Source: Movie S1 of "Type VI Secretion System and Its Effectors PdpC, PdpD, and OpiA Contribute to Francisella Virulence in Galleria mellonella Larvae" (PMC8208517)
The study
The authors infect Galleria mellonella larvae with Francisella tularensis subsp. novicida lacking T6SS components or effectors, and check the T6SS of the same strains by live imaging.

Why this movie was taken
To compare the T6SS between strains. The sheath protein IglA is fused to sfGFP (green), merged with phase contrast (grey). Bacteria sat on PBS-agarose pads for 1 h at 37°C, then were imaged at 30°C. Clips seem to follow one another, labelled with an example number and strain: parental first, then presumably ΔpdpB (T6SS-negative control), ΔclpB and effector or anmK deletions, single or combined, ending with ΔpdpC ΔpdpD ΔanmK. One frame per 30 s for 5 min; the printed clock (0 to 300 s) presumably restarts with each clip. Scale bar about 1 µm (inferred from pixel size); field about 3.3 µm.

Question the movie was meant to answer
How is IglA-sfGFP distributed in each strain, does this change over 5 min, and do strains differ?

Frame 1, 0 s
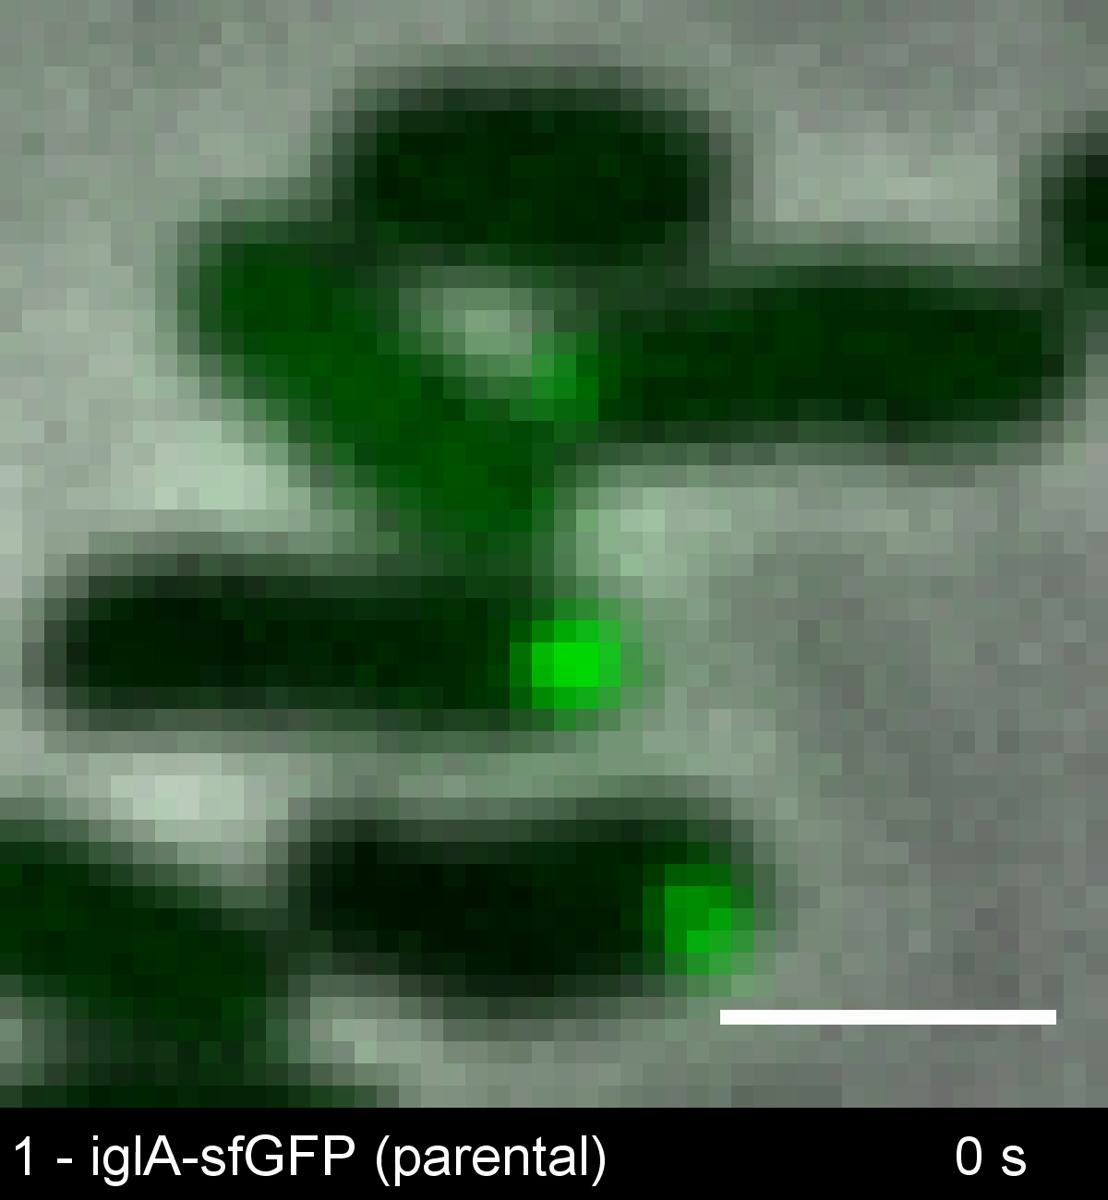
These Francisella build a type VI secretion system, a contractile nanomachine that pushes effectors out of the cell. From other work, a membrane complex that includes PdpB anchors a baseplate, from which an inner tube grows inside a sheath of IglA and IglB. Sheath contraction drives the tube and its effectors outward, then ClpB unfolds the spent sheath so its subunits can be reused. IglA-sfGFP reports both pools: free subunits spread through the cytosol, while a sheath concentrates them into a focus. The strain comparison asks whether losing the anchor, the recycling ATPase, or effectors such as PdpC and PdpD changes that cycle.

In this parental clip, two neighbouring rods each hold a compact IglA focus, about 0.3-0.4 µm long, at one pole while the rest of their cytosol is the darkest in the field, as expected if much of their IglA is packed into a sheath. A weaker focus sits where two other cells meet, probably at the pole of one of them. The obliquely lying cell has the strongest diffuse signal and no clear focus of its own, so its IglA is probably mostly unassembled. The uppermost cell also lacks a focus; its diffuse signal is about half that of the oblique cell but well above the cytosol of the focus-bearing rods, so it too holds free IglA, only less of it. One time point cannot separate growing, contracted and dissolving sheaths.

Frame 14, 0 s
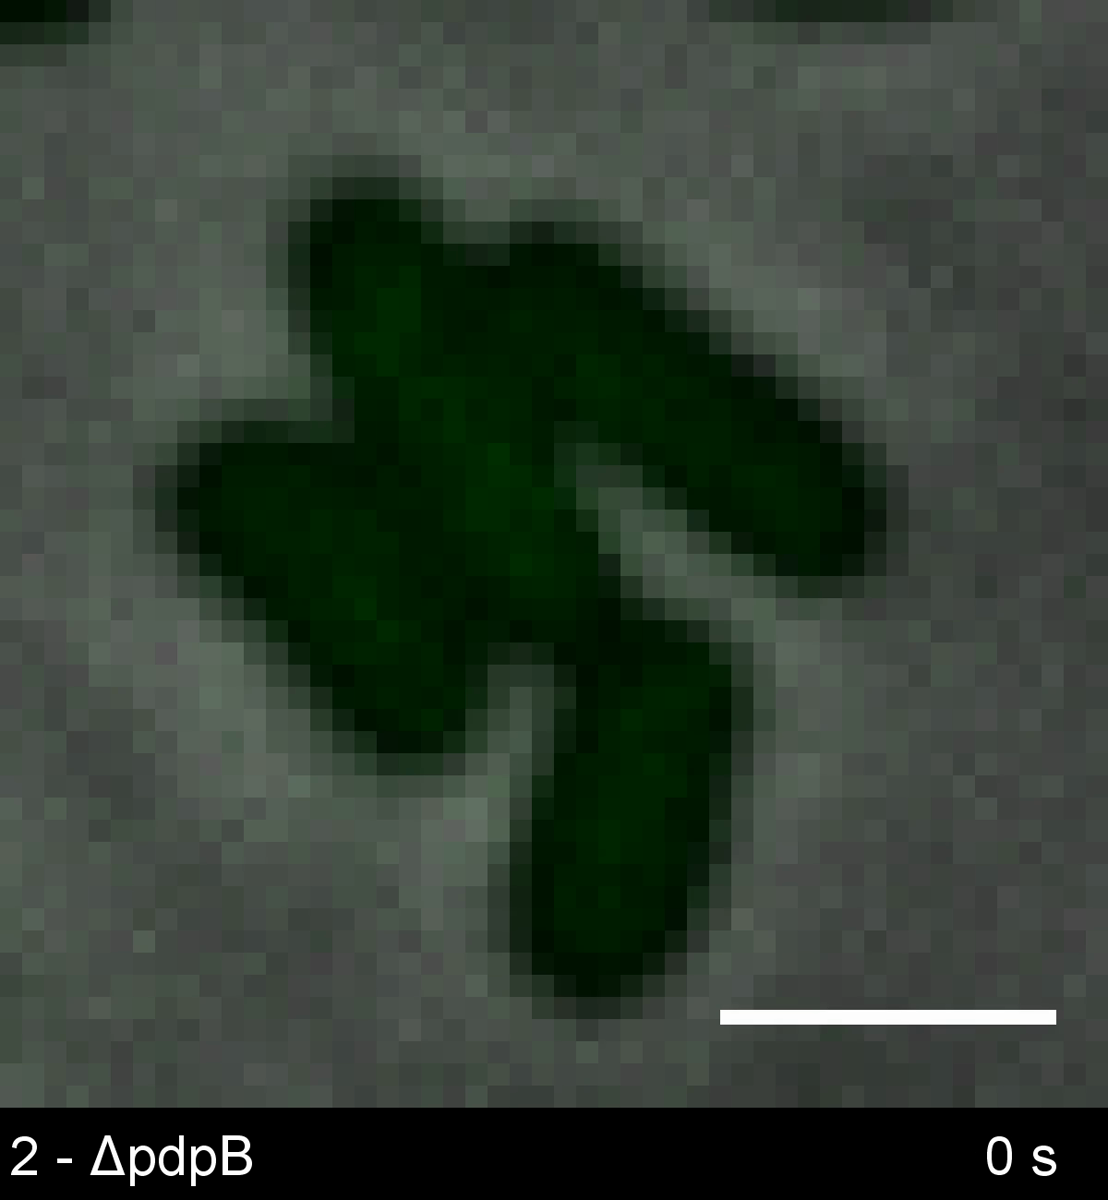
Without PdpB, these Francisella assemble no bright IglA sheath like those in the first parental cells. Free IglA stays spread through the cytosol of nearly every rod, both across the first ΔpdpB example and at the start of this second one, where four or so touching cells are evenly dim with no focus. This fits a requirement for the PdpB-containing membrane complex: without that anchor, a baseplate probably cannot be docked to start sheath polymerisation. An earlier study likewise found no IglA structures without PdpB (PMC5481754). A diffuse frame alone is not diagnostic, though: the second parental group, shown at one time point, has no focus either.

One cell in the first ΔpdpB example is an exception, with a faint IglA spot near one pole. It stands out from about 30 to 240 s, hops about 0.2 µm within the pole region, never elongates or empties the cytosol, and has nearly dispersed by 270-300 s. It is probably a small unanchored cluster held loosely at the pole, perhaps by nucleoid exclusion, rather than a firing sheath. A focus alone therefore does not prove T6SS activity; growth, sudden compaction and cytosolic depletion are better signs.

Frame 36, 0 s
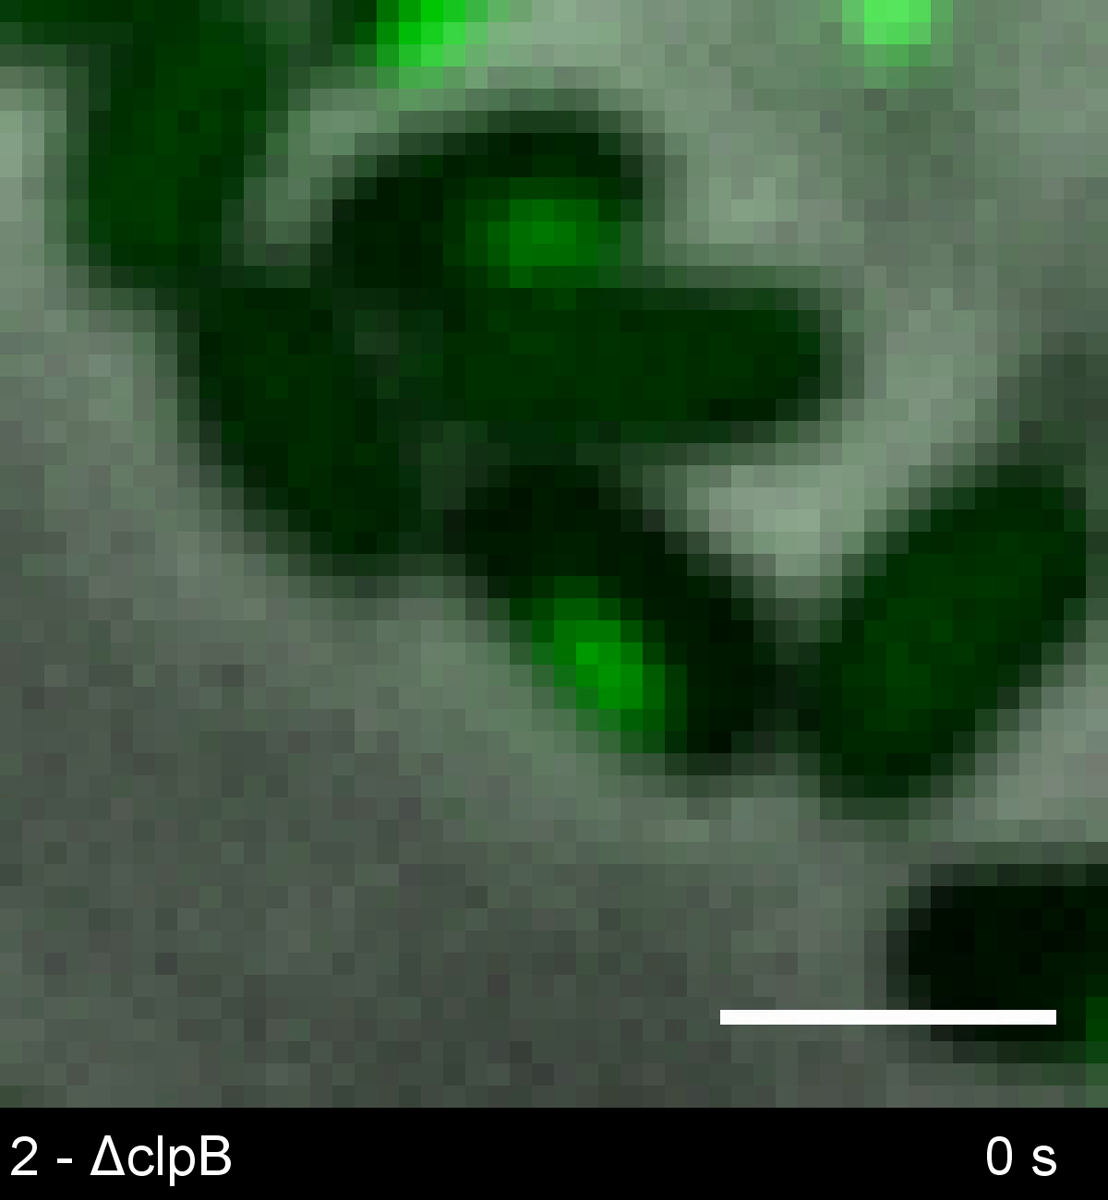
Without ClpB, these Francisella hold bright IglA foci that do not dissolve. In the first ΔclpB example, three rods carry foci roughly 0.4-0.5 µm long in a depleted cytosol, and all three last the full 300 s at nearly constant brightness without the cytosol refilling. One shifts about 0.2 µm from the cell edge near a pole into the cell body, mostly within the first 30-90 s, then stays put. It may be a contracted sheath that came off its anchor, though no contraction was resolved.

The second example starts with the same split. Two rods carry foci away from the pole tips in depleted cytosol, while neighbours are evenly diffuse. Cells without foci have probably not yet fired, whereas the others have most of their IglA locked away, leaving little to build another sheath. In earlier work ΔclpB cells still assembled and contracted sheaths but never took them apart, and ΔclpB cells lacking PdpB kept some bright static foci too (PMC5481754). So most of these foci are probably spent sheaths, but some could be plain aggregates, since ClpB is also a disaggregase.

The second ΔpdpB group stayed diffuse through 300 s, apart from a barely detectable enrichment at 150-210 s, strengthening the case that assembly needs the PdpB-containing anchor.

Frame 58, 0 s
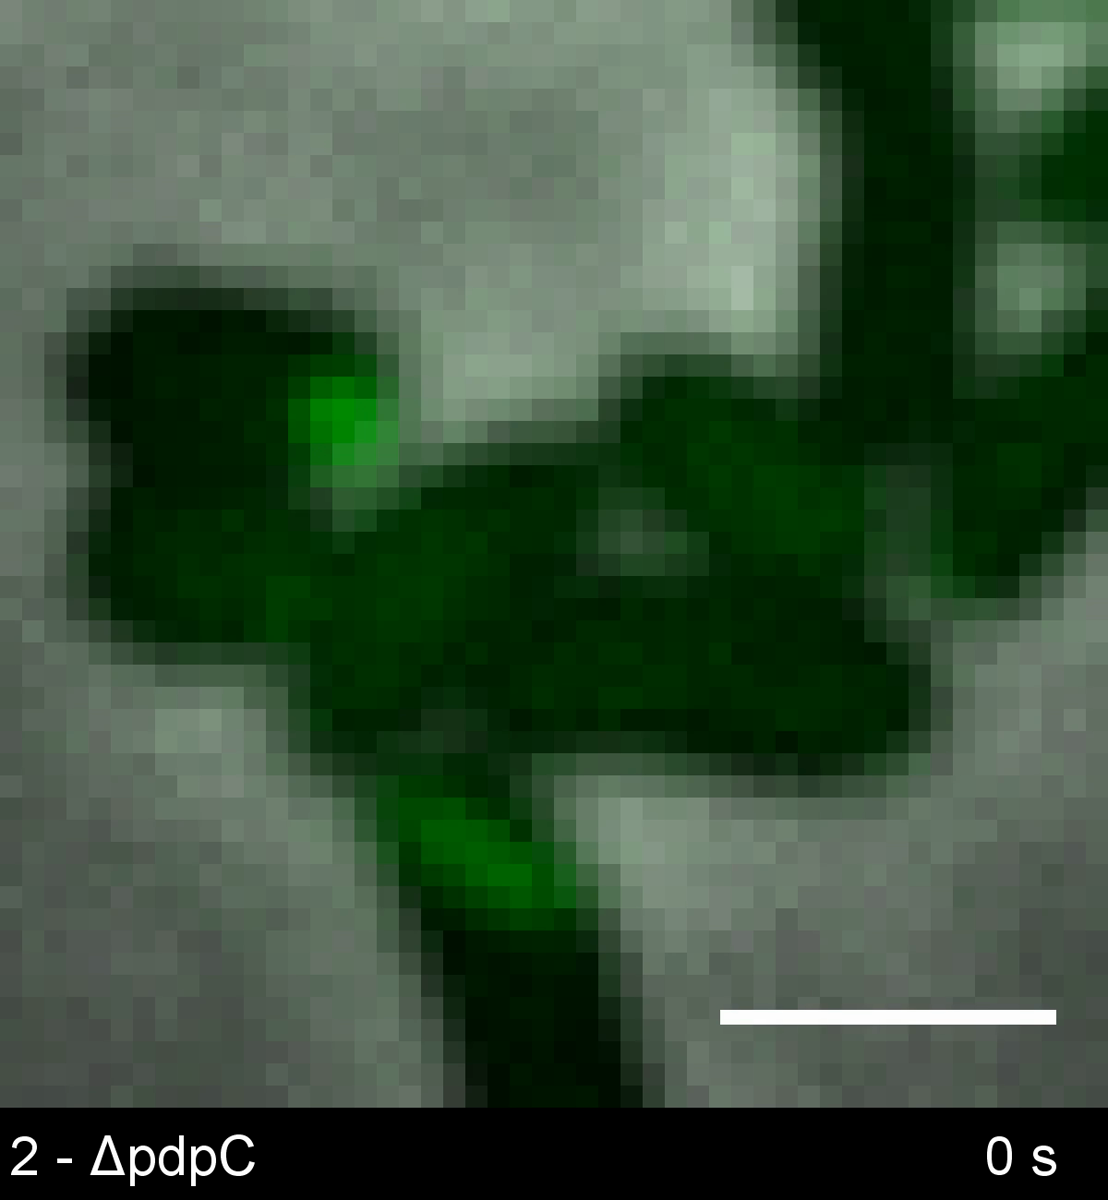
Francisella lacking PdpC still builds, apparently fires and recycles IglA sheaths, so this effector, unlike the PdpB anchor, is dispensable for the cycle. In the first ΔpdpC example, one rod starts with a faint spot near a pole. The spot brightens from 30 s and extends slightly inward by 120 s while the cell's cytosol dims, as expected if free IglA is polymerising into a sheath. The focus is never lost: between 180 and 210 s it becomes rounder and brighter and moves about 0.15 µm back to the pole, fitting contraction toward a polar anchor. From 240 to 300 s it fades to about its starting level while the cytosol partly refills, as expected when a spent sheath is disassembled. Neighbouring rods stay diffuse.

In the second example, one cell already has a polar focus and another an oblique, elongated structure across its body near one end, probably an extended sheath. Both have depleted cytosol.

The second ΔclpB pair kept both foci through 300 s with only small shifts and no cytosolic refilling, which supports blocked recycling.

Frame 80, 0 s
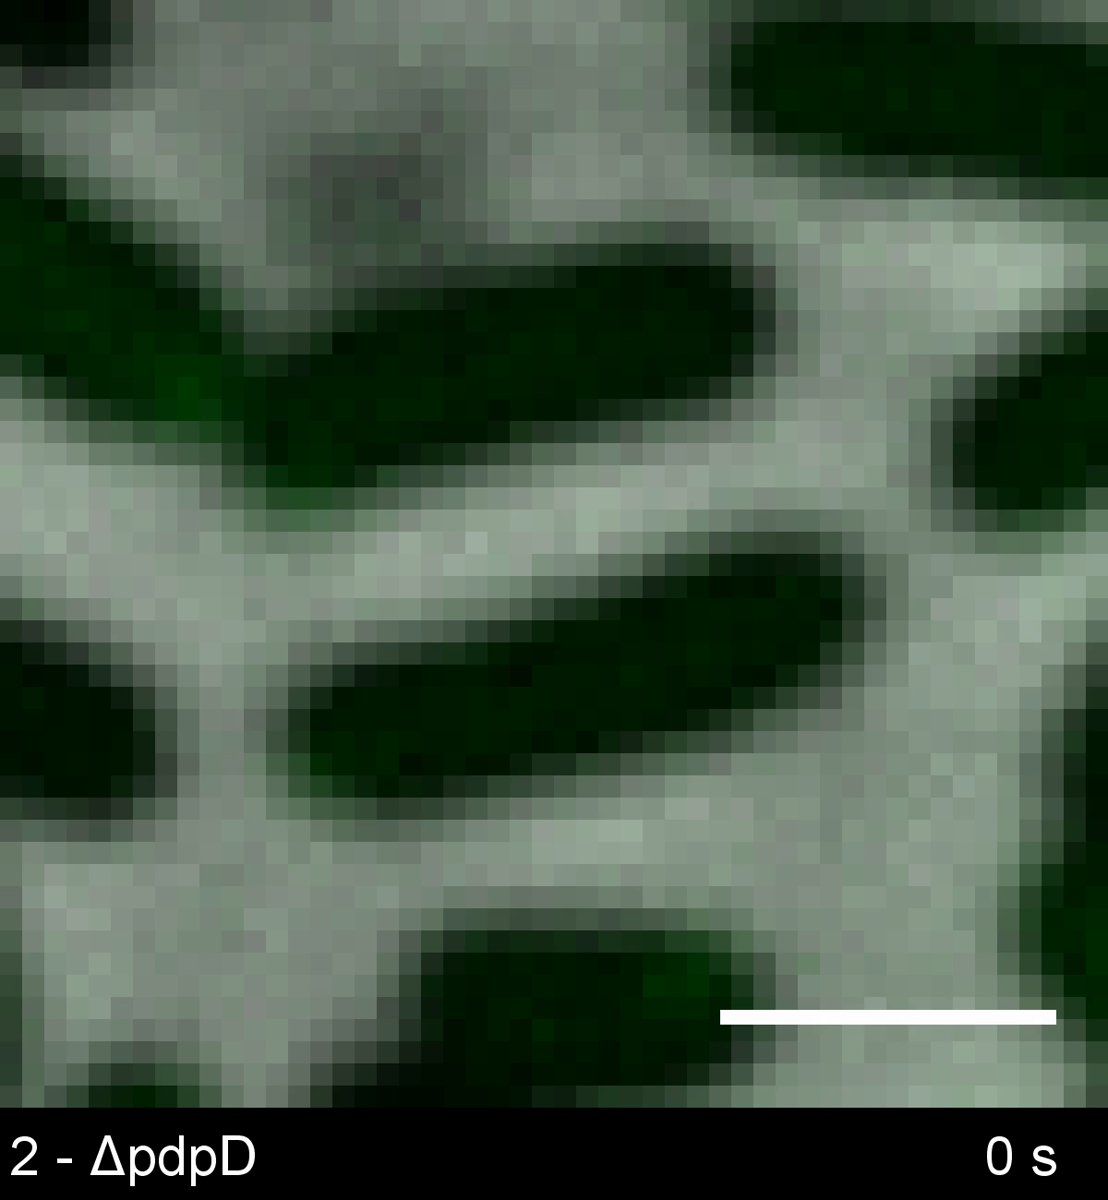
Francisella without PdpC repeats the sheath cycle in three cells of the second example. The oblique structure was an extended sheath about 0.6 µm long that became a shorter, much brighter focus near the cell end within the first 30 s, so apparent contraction is far faster than assembly. By 210 s that focus had faded while the cell's cytosol brightened. The neighbour's polar focus dimmed from the start and was gone by about 180 s as its cytosol refilled evenly, the recycling absent from ΔclpB, so ClpB is probably unfolding these sheaths. A third, initially diffuse rod began a focus at 60 s, extended it to about 0.6 µm by 210 s while the far end of its cytosol emptied, then held a compact, brighter focus back near the starting point at 240 s.

ΔpdpD cells also assemble and apparently fire. In the first example, one diffuse rod nucleated a polar spot at 60 s, extended it to about 0.6 µm by 150 s with its cytosol almost emptied, and by 180 s held a compact, brighter focus at the same pole. By 300 s this had dimmed and some refilling had begun. The other rods stayed diffuse. The second group begins mostly diffuse, with only slight polar enrichment in a few cells.

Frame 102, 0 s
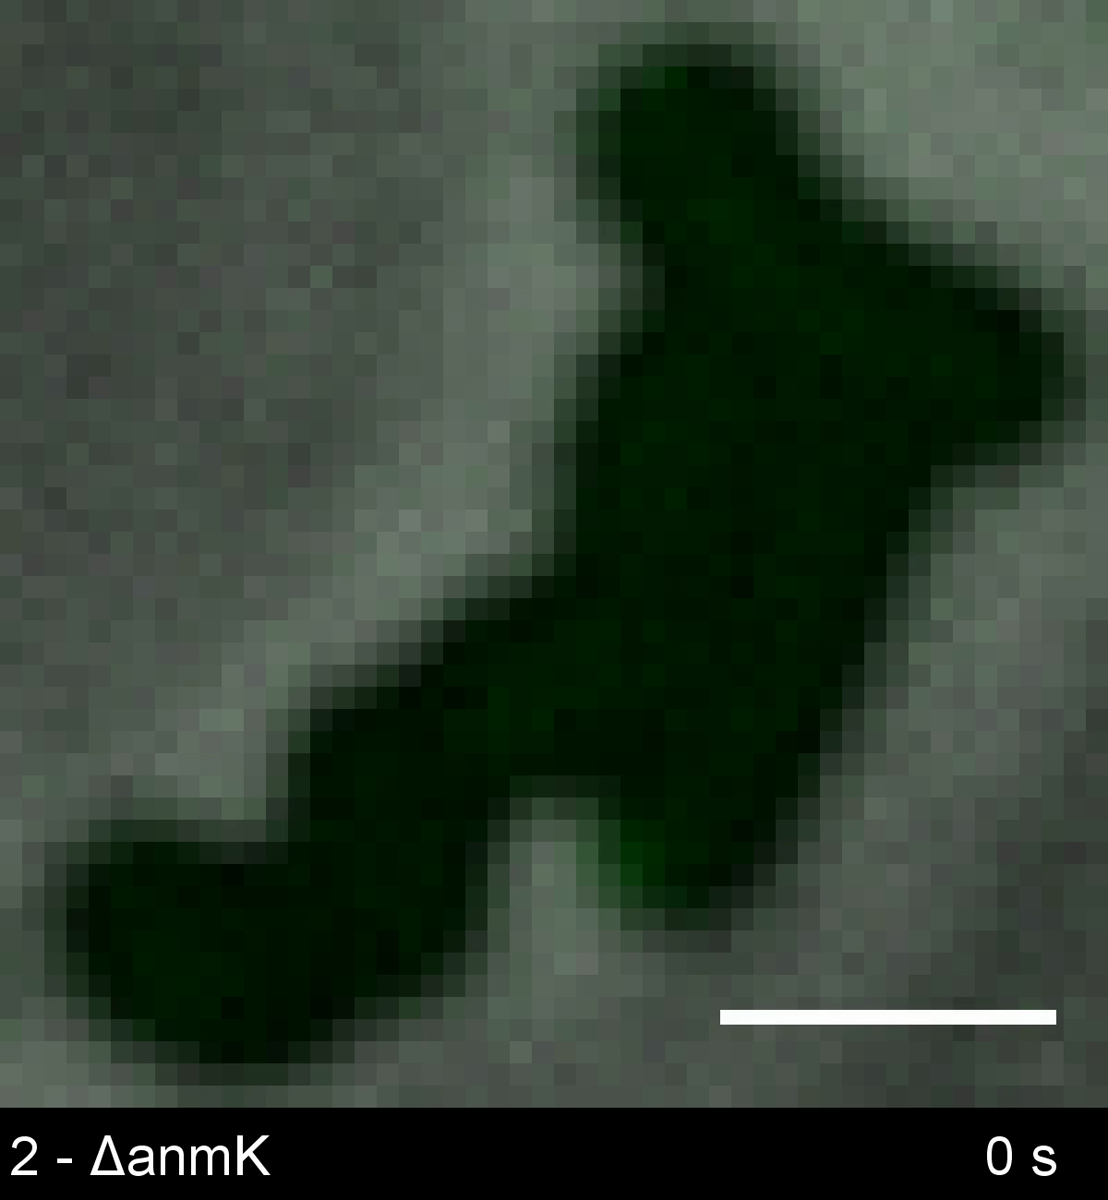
Francisella without PdpD runs the whole cycle in its second example. One initially diffuse rod nucleated a polar spot by 30 s, packed its IglA into an oblique sheath nearly 0.6 µm long by 120-150 s, and emptied the rest of its cytosol. By 180 s this was a compact, brighter focus near the same pole, as expected for contraction, and by 300 s the focus had largely gone and the cytosol had refilled. The rod above it formed a polar focus from 60 s, emptied part of its cytosol, and also began to fade and refill by 300 s.

Loss of AnmK, thought to be a kinase that recycles peptidoglycan fragments, leaves the sequence intact too. In its first example, a faint focus where one rod meets its neighbour extended inward to about 0.5 µm by 90 s as that rod's cytosol dimmed, and was short again, back at the starting pole, by 120 s, so it probably contracted. It then faded and was gone by about 270 s with the cytosol refilled. The touching rod above began brightening a focus of its own at 240 s, so neighbours are out of phase. The second group starts mostly diffuse, with one weak polar focus that may be a beginning sheath.

